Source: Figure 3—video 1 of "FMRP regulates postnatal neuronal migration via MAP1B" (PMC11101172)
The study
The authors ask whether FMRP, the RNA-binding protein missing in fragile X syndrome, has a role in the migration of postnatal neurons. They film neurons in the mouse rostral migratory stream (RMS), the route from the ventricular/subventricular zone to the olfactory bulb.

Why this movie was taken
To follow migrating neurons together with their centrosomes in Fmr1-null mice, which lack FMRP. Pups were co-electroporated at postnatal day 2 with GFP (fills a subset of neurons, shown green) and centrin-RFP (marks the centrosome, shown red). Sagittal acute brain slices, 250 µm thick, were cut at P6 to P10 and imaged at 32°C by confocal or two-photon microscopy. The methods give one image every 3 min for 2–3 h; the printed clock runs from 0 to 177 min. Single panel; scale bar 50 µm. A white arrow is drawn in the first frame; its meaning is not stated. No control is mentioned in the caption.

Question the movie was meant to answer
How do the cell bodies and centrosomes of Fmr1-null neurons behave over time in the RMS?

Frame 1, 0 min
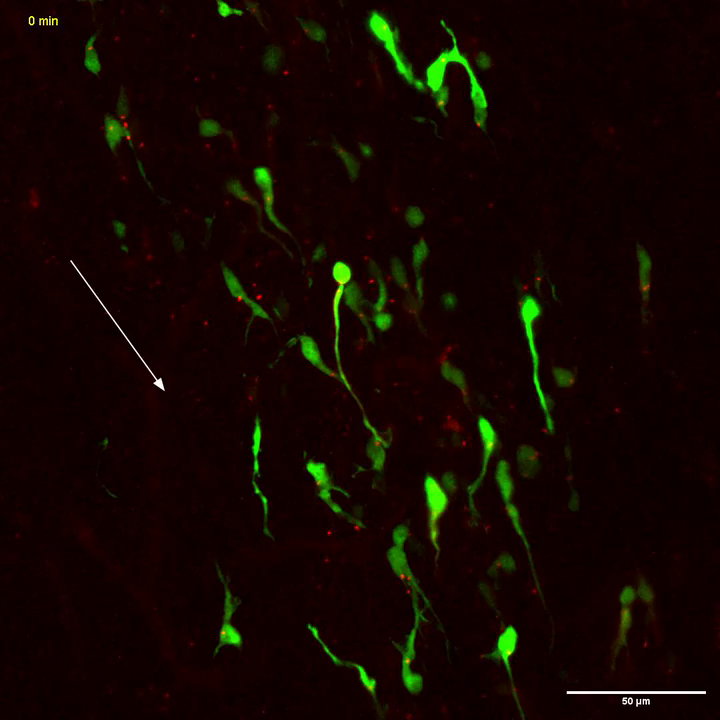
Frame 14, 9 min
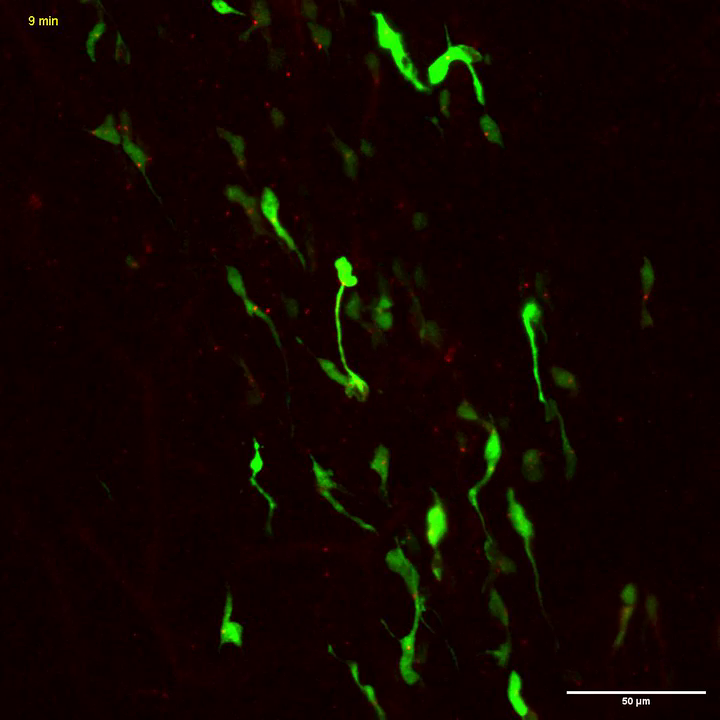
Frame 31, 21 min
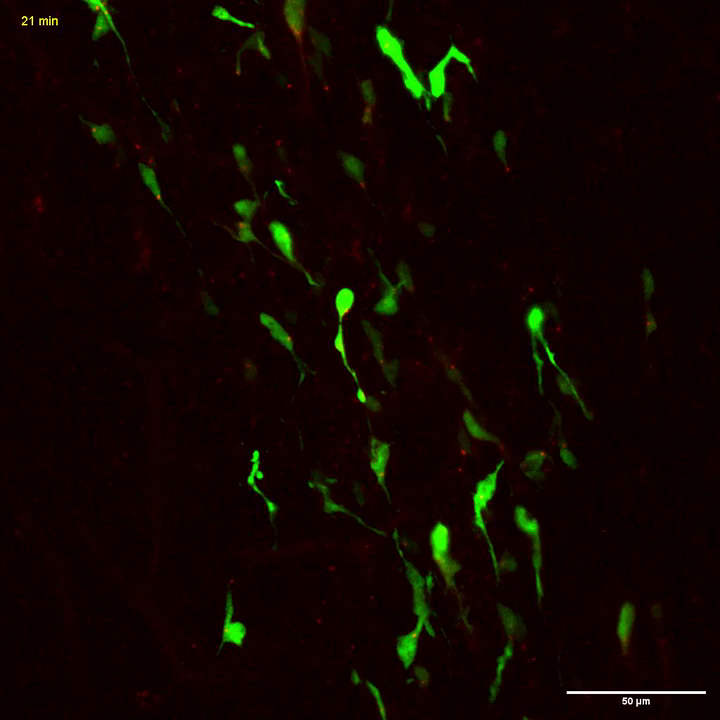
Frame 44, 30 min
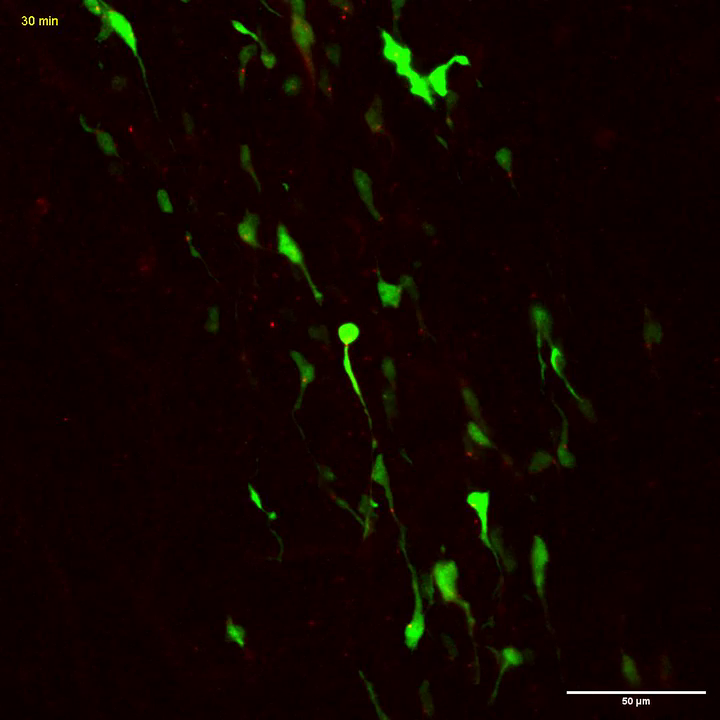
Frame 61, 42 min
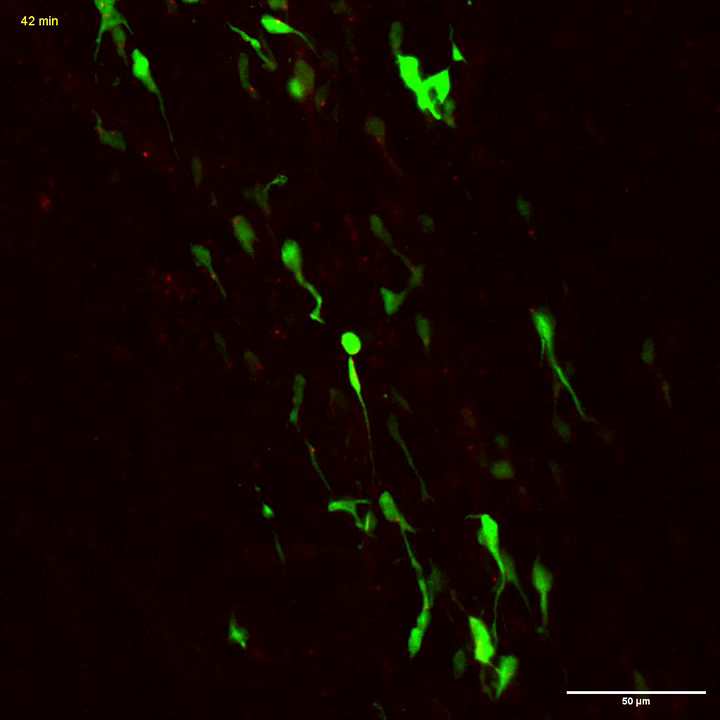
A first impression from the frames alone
One neuron travels persistently against the stream for the whole recording. Seen: a neuron polarized upstream at 0 min moves almost 90 µm upstream in repeated centrosome-first steps, past neurons going the other way. This persistence looks like stable wrong-way polarity, not random wandering. Inference: the stepping machinery works while the directional cue is ignored or misread. Occasional retrograde migration may also occur in normal RMS slices.

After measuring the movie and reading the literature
One young neuron crawls backward, against traffic
In a brain slice from fragile X model mice, one young neuron steps away from the olfactory bulb for almost three hours while its neighbours go the right way; the source paper already counts such wrong-way cells, and counts some in control slices too.

One neuron was tracked, so no frequency follows, and the test that would decide its meaning, run lengths in null versus control slices, could not be run.

Most young neurons in this field of the rostral migratory stream travel down the image, along the arrow. This one starts near the lower edge with its leading process pointing toward the ventricle and moves that way for 177 minutes, ending in the centre. Over 60 time points its cell body ends 88.6 µm from the start, at 151 degrees to the arrow. All four large jumps go upstream, as do 27 of 30 movements above 1 µm. The slice drifts slightly the other way, so drift does not create the run. Two crowded stretches, at 18-36 and 117-135 min, are the weak points of the track. It also pauses for some 20 minutes and gains little at the end.

Its stepping is normal in form. The centrosome lies upstream of the soma centre in 59 of 59 scored time points and is further ahead before the four large jumps (8.9 µm) than at other times (4.5 µm; permutation p=0.001); one further advance led only to a 5.2 µm step. Speed, pausing, jump rate and sinuosity are near the paper's Fmr1-null medians. It looks like an ordinary mutant neuron with its axis reversed. That it ignores or misreads a cue for lack of FMRP is untested. Nor is polarity stable in every cell: a large neighbour swaps its process to upstream at about 140 min with little movement.

Shorter upstream runs occur in the other Fmr1-null movie (one cell, 54 µm) and in the null movie with Map1b knockdown (one cell, 69 µm). In the single control movie I saw none in the stream, only an edge cell moving 17 µm. That is too little to call it absent.

The source paper already counts such cells. Figure 2D puts 6.5% of null and 4.1% of control neurons in the backward quadrant; the knockdown experiment gives 28.6% and 20.6%. Overall direction differs significantly in the paper, but on counts I inferred from percentages the backward quadrant alone does not differ clearly (p=0.35, 0.17; pooled 0.09). Its centrosome figures are not split by direction. A study in the same preparation also finds only about 70% of control cells heading to the bulb.

The observation is real, but it is one example of a class already plotted and present in control slices. Only the run length and centrosome sequence of a single reversed neuron are left as unreported.

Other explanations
1. Track joins different cells: for, two crowded stretches and a dim period; against, continuous upstream process and centrin spot. About 6%.
2. Drift: rejected; the fixed blob drifts downstream and most neighbours move downstream. Under 1%.
3. FMRP-specific misreading of guidance: for, clear upstream runs seen in 2 of 2 other Fmr1-null-background movies and none in 1 control movie, and the paper's overall directionality differs (Fisher p<0.001, fig 2D). Against, rear quadrant alone is 6.5% vs 4.1% (my Fisher test on counts inferred from percentages: 12/184 vs 7/171, p=0.35; with 11/275, p=0.28), knockdown 36/126 vs 22/107, p=0.17, pooled p=0.09; sideways cells differ more (9.2% vs 1.2%). Inferred counts may be wrong, and the tests ignore animal. About 20%, compatible with the main explanation.
4. Slice-wide cause (depth, cut surface, damage, time after cutting): not testable from the movies. About 25% as a contributor.
5. Local exploration: net/path 0.71 is above the 0.6 'directed' limit used in the field. Later turning back cannot be excluded; other cells here do change polarity.

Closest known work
Nearest: PMC11101172 (source, opened). Same class of cell, plotted as rear-quadrant percentages in null, control, knockdown and control-miRNA slices. Left as new: only the single-cell run length and centrosome sequence of one reversed neuron.
PMC4324876 (opened in passages): electroporated mouse RMS slices, 3 h imaging; about 70% of control cells move toward the bulb, about 40% with TrkB-Fc; cannabinoid or FGF blockers also cut it. Same preparation; not about reverse runs, no Fmr1.
PMC4422745 (opened in passages): drebrin phospho-mutants raise the share of RMS neuroblasts pointing to the SVZ; over 95% of controls point to the bulb. Fixed tissue, different gene.
PMC2780296 (opened in passages): SVZ/RMS slices; about a third of motile cells explore locally. Different from a directed reverse run.
PMC7838331 (review, opened in passages): receptors needed for directionality. Background only.

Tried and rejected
Automatic detection and linking on all four movies failed its positive control: it broke the target track (its strongest reversal in the main movie was 18.5 µm, another cell), so its counts are not used; its candidates only chose places to look. Frame-to-frame registration mixed in cell movement and was not used as drift. The first centroid pass jumped to a neighbour at 126 min and was corrected. Several fig5-video1 runs flagged around (460,430) appear to be one cell. Blob detection gave 83-145 spots per time point, which includes processes and debris, so it is not used as a neuron count. Wording in my first draft that mislabelled the Fmr1-null movie is corrected.

